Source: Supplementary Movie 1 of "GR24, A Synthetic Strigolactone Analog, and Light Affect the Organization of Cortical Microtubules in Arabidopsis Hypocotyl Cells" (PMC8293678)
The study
The authors grow wild-type (Col-0) and strigolactone-insensitive max2-1 Arabidopsis seedlings in light/dark cycles or in continuous darkness, with or without the synthetic strigolactone GR24 or the strigolactone biosynthesis inhibitor TIS108, and examine hypocotyl growth and the organization and dynamics of cortical microtubules.

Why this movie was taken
It is the mock (solvent-only, dilute acetone) control for the microtubule dynamics series. It shows epidermal cells from the middle part of the hypocotyl of a living, dark-grown (etiolated), 4-day-old Col-0 seedling. Microtubules are labelled green with GFP-MBD, the microtubule-binding domain of mammalian MAP4 fused to GFP. Single-panel time-lapse structured illumination microscopy (SIM). The printed clock runs from 0 to 250 s over 20 frames, so about 13 s apart if evenly spaced; the paper gives an acquisition rate of about 0.4 frames per second, so this file may be subsampled. Scale bar 10 µm.

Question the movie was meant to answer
How do individual or bundled cortical microtubules and their ends behave over a few minutes in control wild-type cells?

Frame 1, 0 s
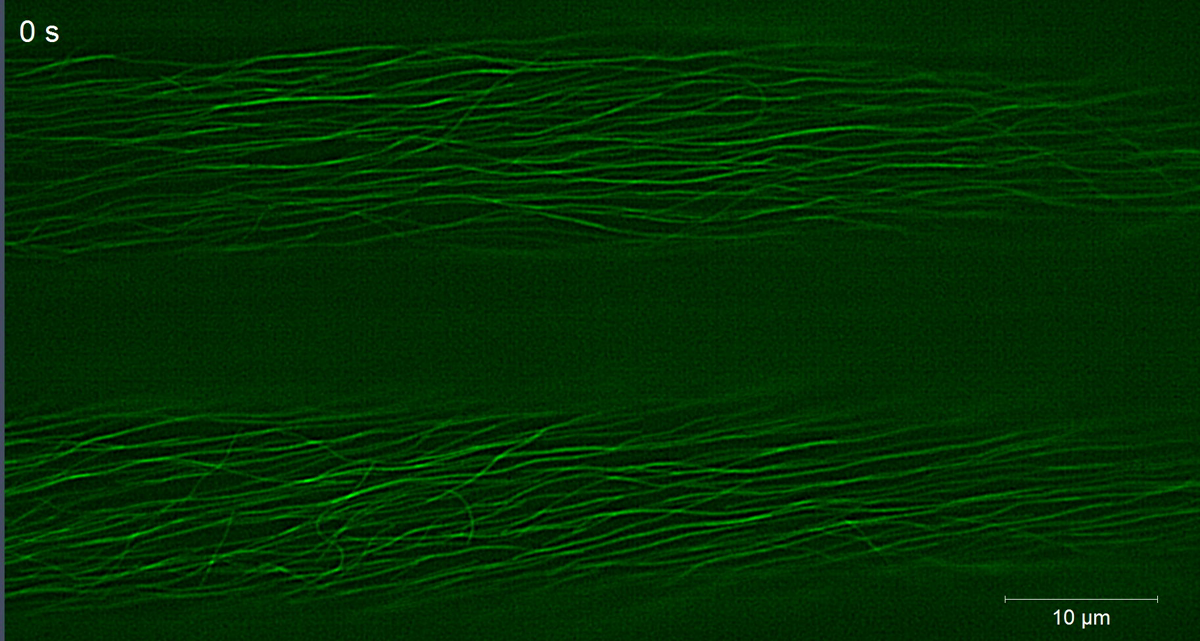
Two epidermal cells of an etiolated hypocotyl hold their cortical microtubules in dense, nearly parallel arrays that run along the cells' apparent long axis, at most slightly oblique to it. The unlabelled strip between them is probably wall and cell surface curving out of the thin focal plane, perhaps including a recessed cell file, rather than a cell without microtubules.

In plant cells generally, these polymers lie against the plasma membrane and guide cellulose synthase, so their orientation biases how the wall yields. New microtubules arise mostly from γ-tubulin complexes on existing ones. Plus ends grow and abruptly shrink, freed minus ends lose subunits slowly, and encounters lead to bundling, crossover or katanin severing. A longitudinal array is commonly associated with slowing elongation, which would suit mid-hypocotyl cells at four days, though growth is not measured here.

GFP-MBD coats the whole lattice, so brighter stretches probably mark bundles and fainter threads single microtubules or small groups. A few thin ones cross the array steeply, and some in the lower cell curve sharply, so alignment is strong but incomplete. One frame cannot tell growing ends from shrinking ones; the following minutes should set the untreated baseline for GR24 comparisons, bearing in mind that MBD itself can stabilise microtubules.

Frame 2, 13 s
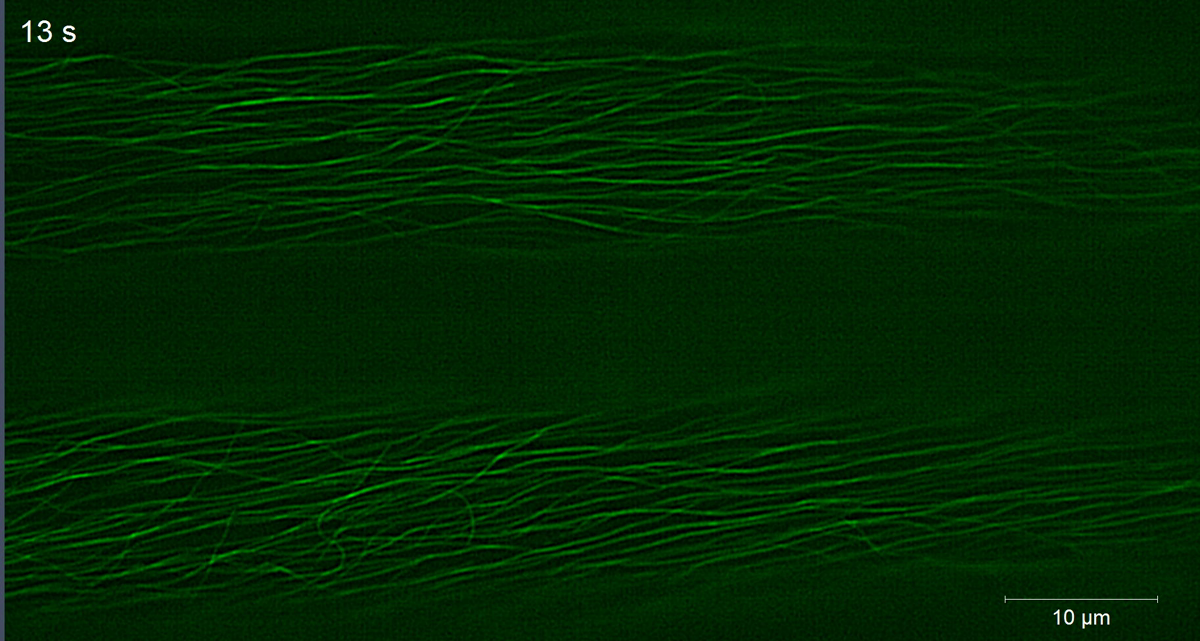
Individual microtubules in the lower cell are already turning over at their ends while the array itself holds its direction. One thin, steep microtubule has lengthened by about 1.5 µm, its free end now crossing longitudinal neighbours it had not passed before. That is roughly 7 µm/min, fast but plausible for a growing plus end. It apparently crosses without turning, as steep encounters often do in plant cells.

About 20 µm farther along the same cell, an oblique microtubule that ran from one longitudinal bundle across its neighbours has lost 2 to 3 µm of its far portion, including a bright stretch where it overlapped another polymer, leaving a short stub. This was probably a plus end that switched to rapid shrinkage, though severing followed by depolymerisation would look the same at this sampling.

The sharply bent microtubules keep their shapes, and the arched one's free end is nearly stationary, suggesting a pause and firm attachment to the membrane. The slight overall dimming is more likely bleaching or a focus or intensity change than polymer loss.

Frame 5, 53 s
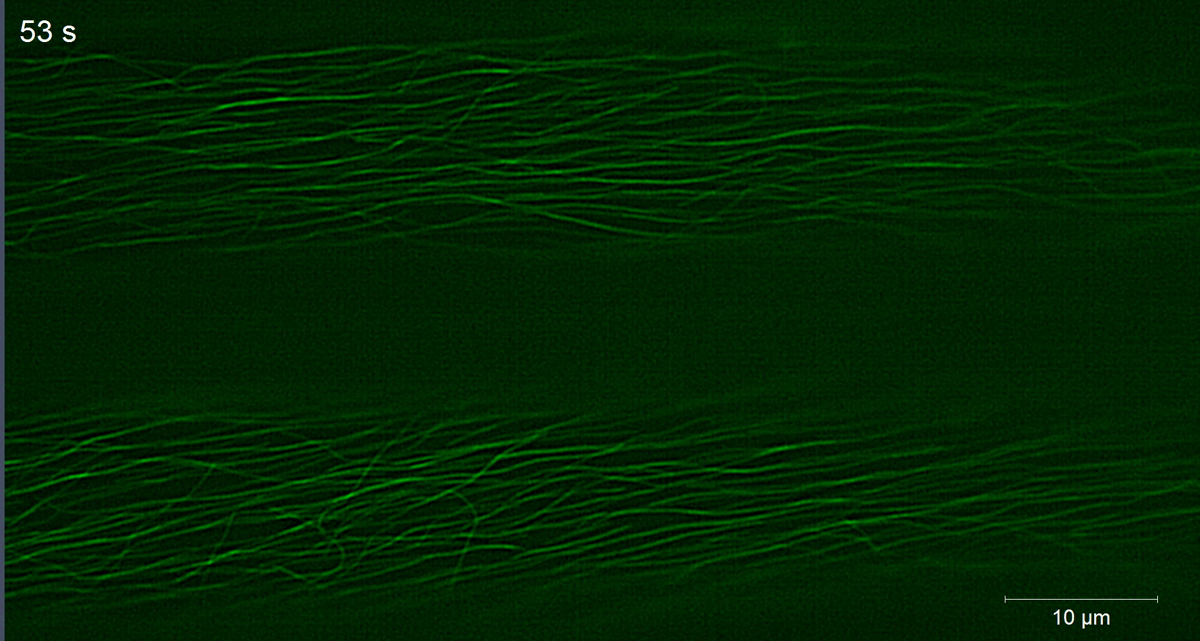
Microtubule ends in both cells are growing and shrinking on their own schedules, while the arrays around them keep their longitudinal direction. In the lower cell, the arched microtubule has extended by roughly 2.5 µm across its neighbours, with most of the gain before 40 s and little since. The near-stationary end I called a pause was therefore brief, and this end is probably a plus end. Its older curve has barely moved, so the growth is likely by tubulin addition at the tip rather than by sliding of the whole polymer.

In the upper cell, a thin oblique microtubule that had crossed several longitudinal ones has lost its far portion, about 3 µm, mostly between 26 and 40 s. A bright stretch where its other end met a bundle has also thinned, probably through loss of one of the overlapping polymers. Catastrophe or severing followed by depolymerisation could explain these losses, and the cut itself is not resolved. Repeated removal of crossing microtubules could help keep the array aligned.

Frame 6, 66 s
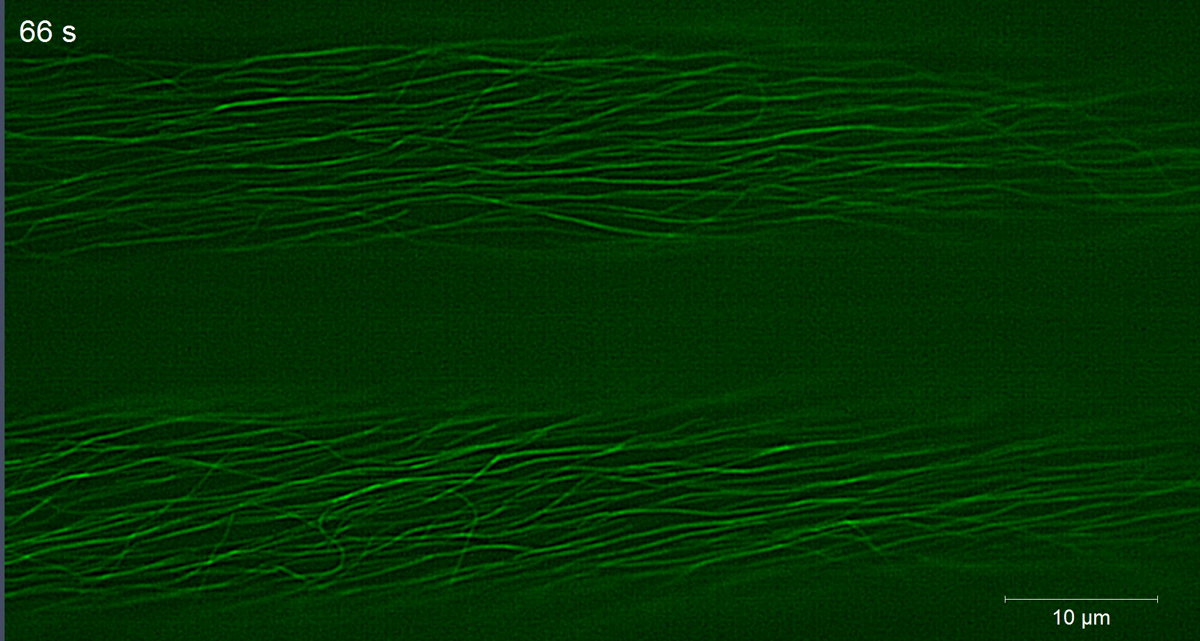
A steep microtubule has disappeared from the lower cell while ends elsewhere extend. This is the one that lengthened at 13 s; about 5 µm of it, with all its crossings, is gone within this interval, while the bundles it crossed remain sharp. Typical single-end shrinkage in Arabidopsis cortical arrays is nearer 13 µm/min [PMC10095967], about 3 µm over such an interval. Catastrophe at one end alone would therefore have to be unusually fast, so severing at a crossing or loss from both ends probably contributed, although no cut is resolved.

Near the upper cell's lower edge, a nearly longitudinal microtubule has advanced by about 1 µm and now ends in a distinct tip, roughly 5 µm/min and plausible for a plus end. Higher in that cell, a thin, steep microtubule appears to reach slightly farther across its neighbours. In the lower cell, an oblique branch leaving a longitudinal bundle is also about 1 µm longer, so new crossings arise as others are removed.

The arched and sharply bent microtubules barely move, which fits attachment to the cell cortex. Signal and background have both risen, so the earlier dimming was probably focus or intensity scaling rather than bleaching.

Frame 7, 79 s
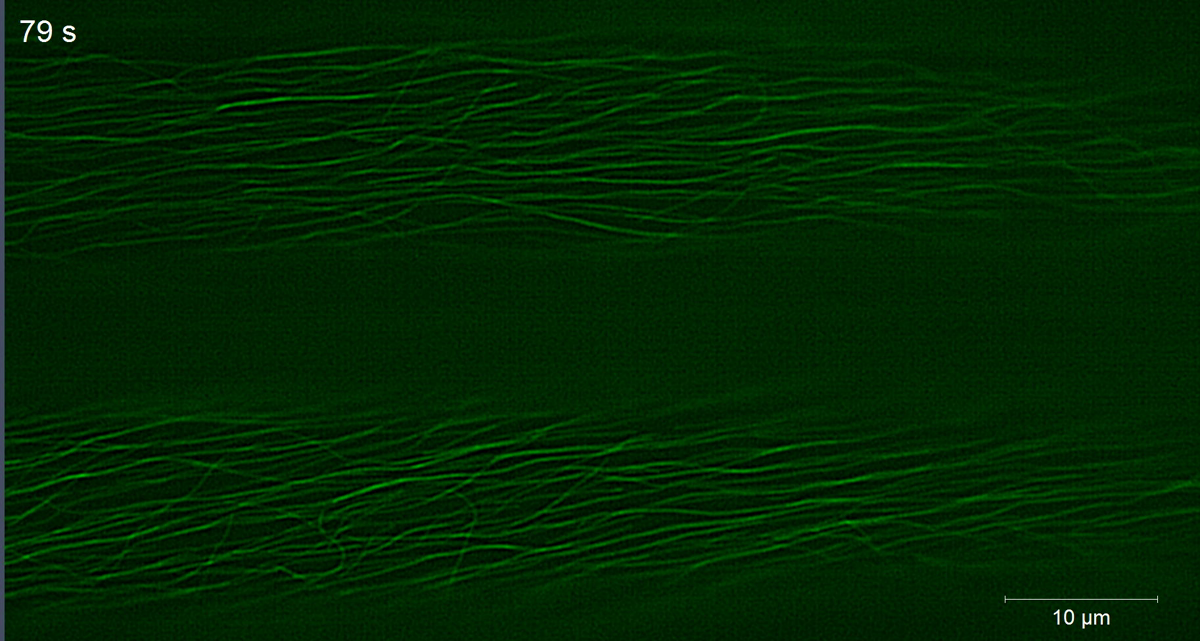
Several microtubule ends are growing across the longitudinal arrays over these 13 s, while most other cortical microtubules hold their place. In the upper cell, the thin, steep microtubule has advanced by about 1.3 µm, roughly 6 µm/min, past another longitudinal neighbour even though the signal has dimmed overall, so this is real growth, probably at a plus end. Near that cell's lower edge, the nearly longitudinal microtubule that gained a tip at 66 s is a little longer again, while a short, steep microtubule beside it keeps its length.

In the lower cell, the oblique branch seen at 66 s has grown by about 1 µm, through another longitudinal polymer and without turning. Elsewhere in that cell a steep microtubule crossing a longitudinal bundle stays intact, and the arched and sharply bent ones keep their shapes. In other etiolated hypocotyl work, katanin often severs crossovers, especially during blue-light reorientation. No cut is visible here, so some crossings persist at least this long in these already longitudinal arrays, perhaps helped by MBD stabilisation.

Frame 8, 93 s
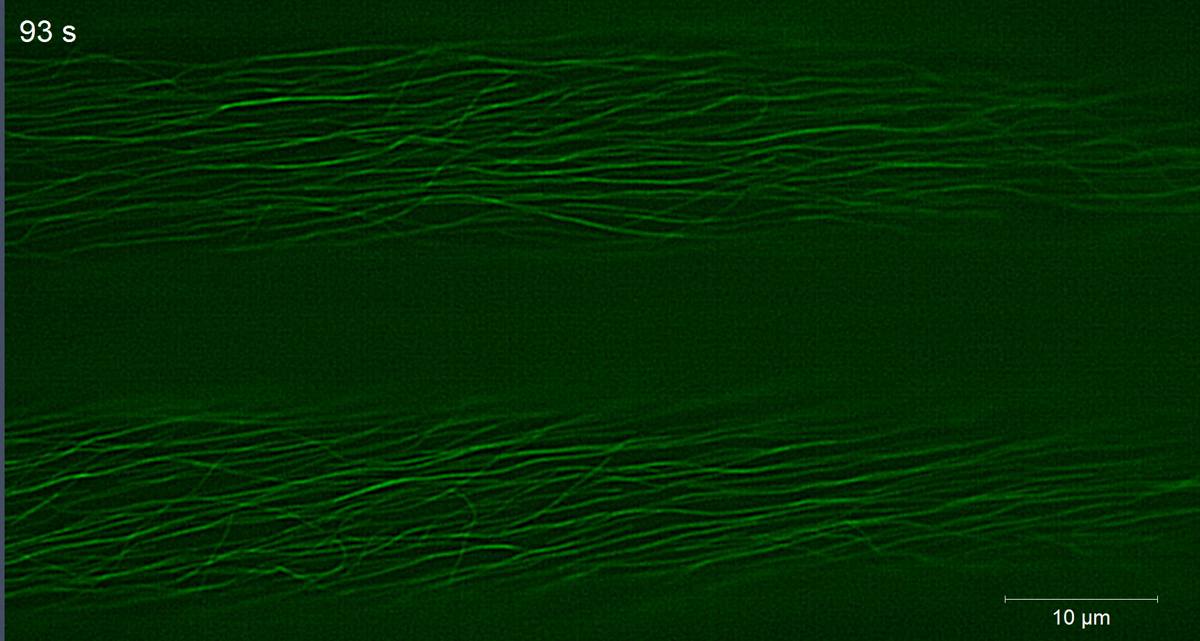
Microtubules show both growth and loss within these arrays. In the upper cell, an oblique microtubule in mid-cell has pushed its lower end about 1 to 1.5 µm farther across the longitudinal polymers. That is roughly 5 to 7 µm/min, which suits a growing plus end. It passes at least one neighbour without turning and nears the arched bundle close to the cell's lower edge. Its signal is strongest where it overlaps other polymers, as expected if MBD from both lattices adds together. The nearly longitudinal microtubule growing near that edge has also advanced and now meets the arched bundle, whereas the short, steep one beside it is unchanged.

In the lower cell, the arched microtubule stays in place, but the sharply hooked microtubule has lost one limb, about 2.5 µm, leaving only its lower curve. It has probably depolymerised from one end after a catastrophe or a cut at one of its crossings, so strong curvature does not guarantee persistence. Array direction is unchanged.

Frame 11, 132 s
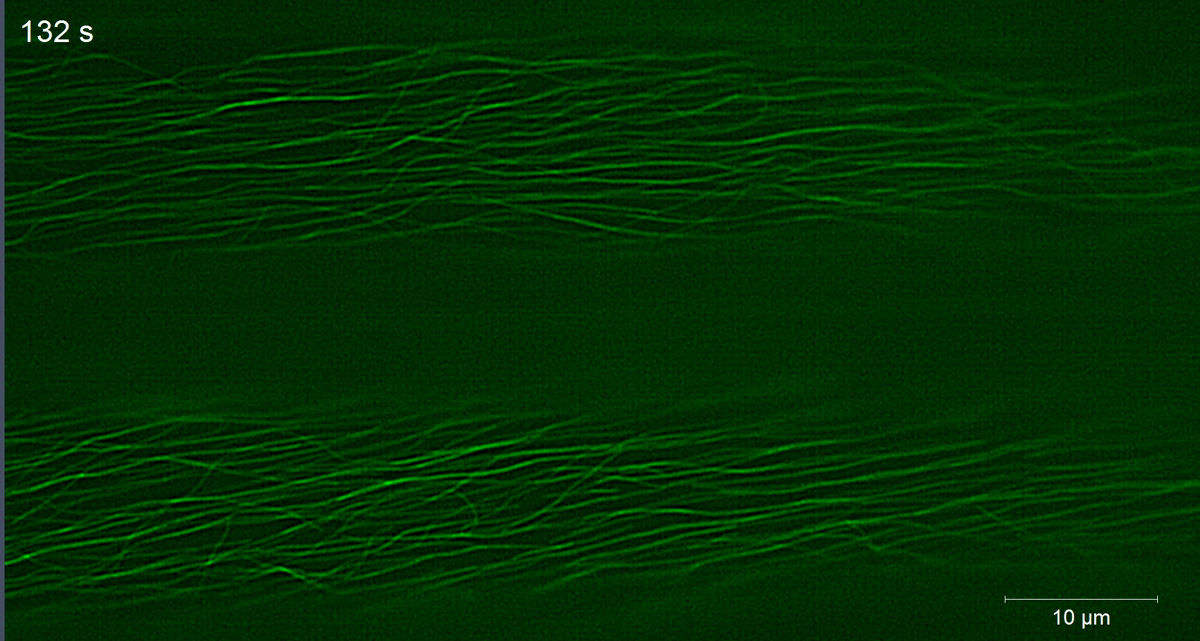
Curved microtubules in the lower cell are losing polymer while new oblique growth appears in the upper cell and both longitudinal arrays keep their direction. The hooked microtubule's remaining curve is gone by 119 s. The arched one is whole at 119 s, but by 132 s it has lost about 4 µm of its free limb, roughly 18 µm/min; the end that grew earlier has probably undergone catastrophe, though severing would look similar. Membrane attachment may hold a bend without preventing depolymerisation. Beside them, the oblique branch that had been growing reaches a longitudinal bundle by 106 s and remains there.

In the upper cell, the arched bundle near the lower edge thins at its crest, probably as one overlapping polymer is lost, while the nearly longitudinal microtubule whose tip appeared at 66 s has grown across the bundle's left limb. The thin, steep microtubule has gained about 2 µm. At 119 s a new oblique microtubule appears against the lower limb of a strongly curved thread, about 30–40° to the array, and is longer by 132 s. Branching nucleation elsewhere gives 30–60° [PMC4203123], so it was probably nucleated there, though no nucleating complex is visible.

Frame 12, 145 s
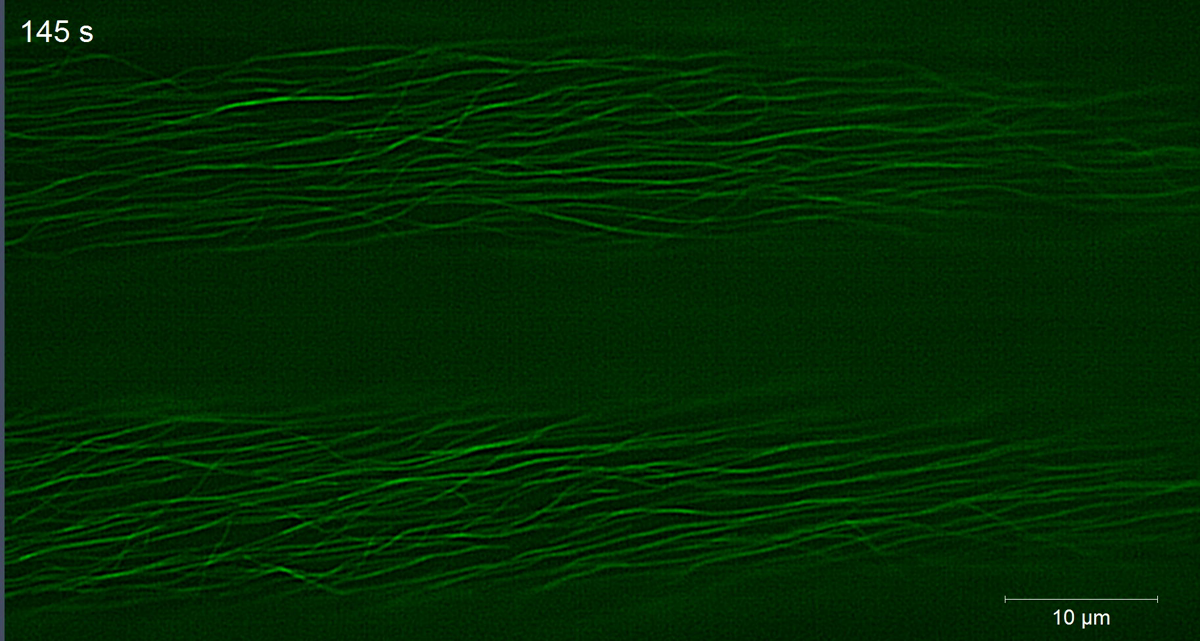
The long oblique microtubule in the lower cell has gone into rapid shrinkage. Its upper part, about 4 µm that had grown across several longitudinal polymers and met a bundle by 106 s, is gone, while its lower part still branches from the bundle below. That is roughly 17 µm/min, typical of a plus end after catastrophe and far too fast for slow minus-end loss; the newest polymer has been removed first. In other Arabidopsis cells, most catastrophes are associated with encounters between microtubules [PMC4715342], and this end had last been seen at a bundle. The arched microtubule's limb is also about 1 µm shorter.

In the upper cell, growth continues. A steep microtubule's faint lower portion emerges beyond a strong longitudinal bundle, roughly 2 µm past where it could be followed before, and keeps its angle, consistent with crossover. At about 9 µm/min this is fast for a plus end, and cleaner contrast may exaggerate it. The new oblique microtubule has lengthened by about 1 µm at the end away from the curved thread. Ends thus still behave independently, and the longitudinal bundles tolerate new crossings without changing direction.

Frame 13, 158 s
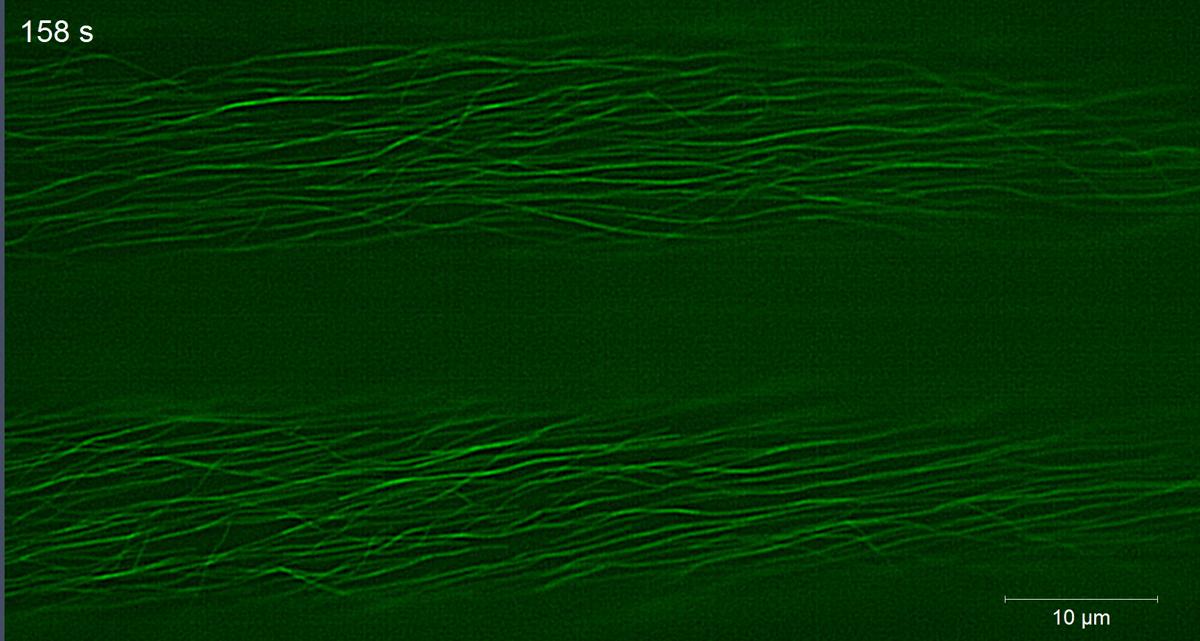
Two microtubules that had crossed their arrays have now collapsed, while the longitudinal bundles hold their place. In the lower cell, the remaining 3 µm of the long oblique microtubule is gone back to the bundle it branched from, so the shrinkage that began by 145 s continued without a lasting rescue.

In mid-cell in the upper cell, the steep microtubule that had been lengthening since 53 s now ends well short of the strong bundle it had just crossed. At least 2 µm has gone, and perhaps 6 µm if all its faint lower portion was polymer. Bundles around it are brighter than before, so this is not a loss of contrast; it is probably a catastrophe. The larger figure would be unusually fast for one end, so a cut may have contributed.

Other crossings are quiet. In the lower cell, a steep microtubule still crosses a bright bundle with both ends almost unmoved and shows no cut, and the short, steep one near the upper cell's edge keeps its length. Crossing microtubules are thus removed one at a time, not in a shared wave, while MBD may help the others to persist.

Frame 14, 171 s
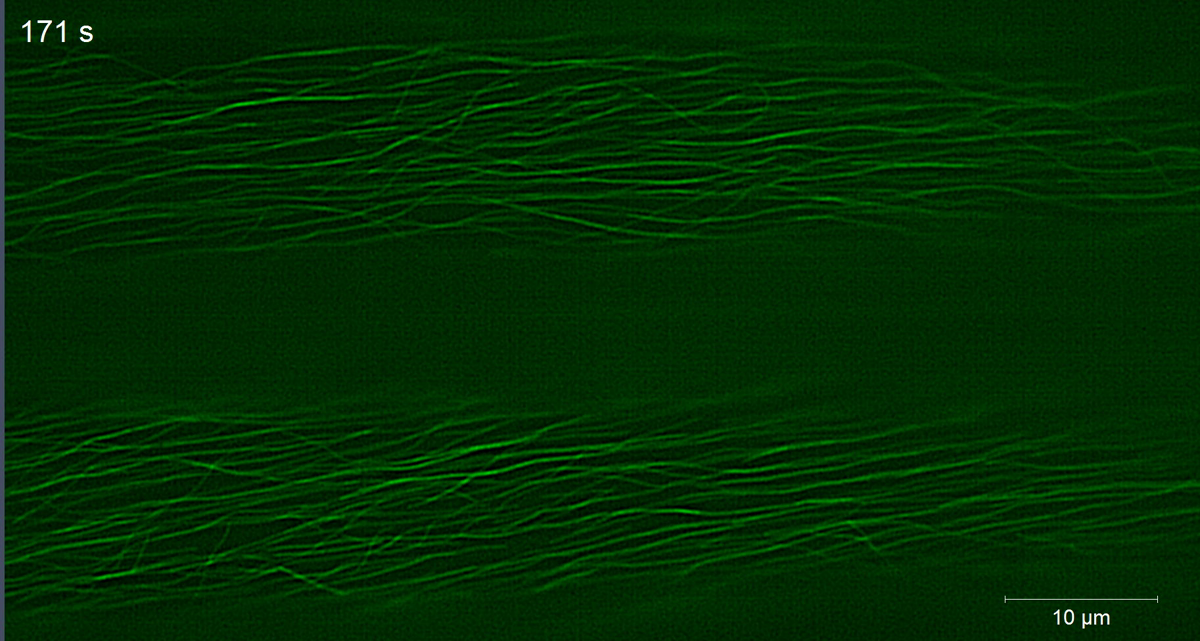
Microtubules in the upper cell are growing again while the longitudinal array keeps its paths and junctions. The steep microtubule that collapsed by 158 s has regained about 1 µm, roughly 5 µm/min, retracing its former line. Its end has therefore probably been rescued and is a plus end, and the rest of the polymer stayed in place at the cortex. The newer oblique microtubule has extended about 2 µm farther across its longitudinal neighbours. It advances at the end away from the strongly curved thread, while its other end stays beside that thread, as expected if it was nucleated there. The curved thread itself has changed little.

In the lower cell, a fine oblique microtubule is easier to follow between bundles. Nearby, the far end of a steep microtubule is harder to trace, which could be early shortening, whether by catastrophe or minus-end loss.

The longitudinal bundles, including their branch points, barely move. This fits attachment to the cortex, and bundling or MBD may add stability, but neither is tested here.

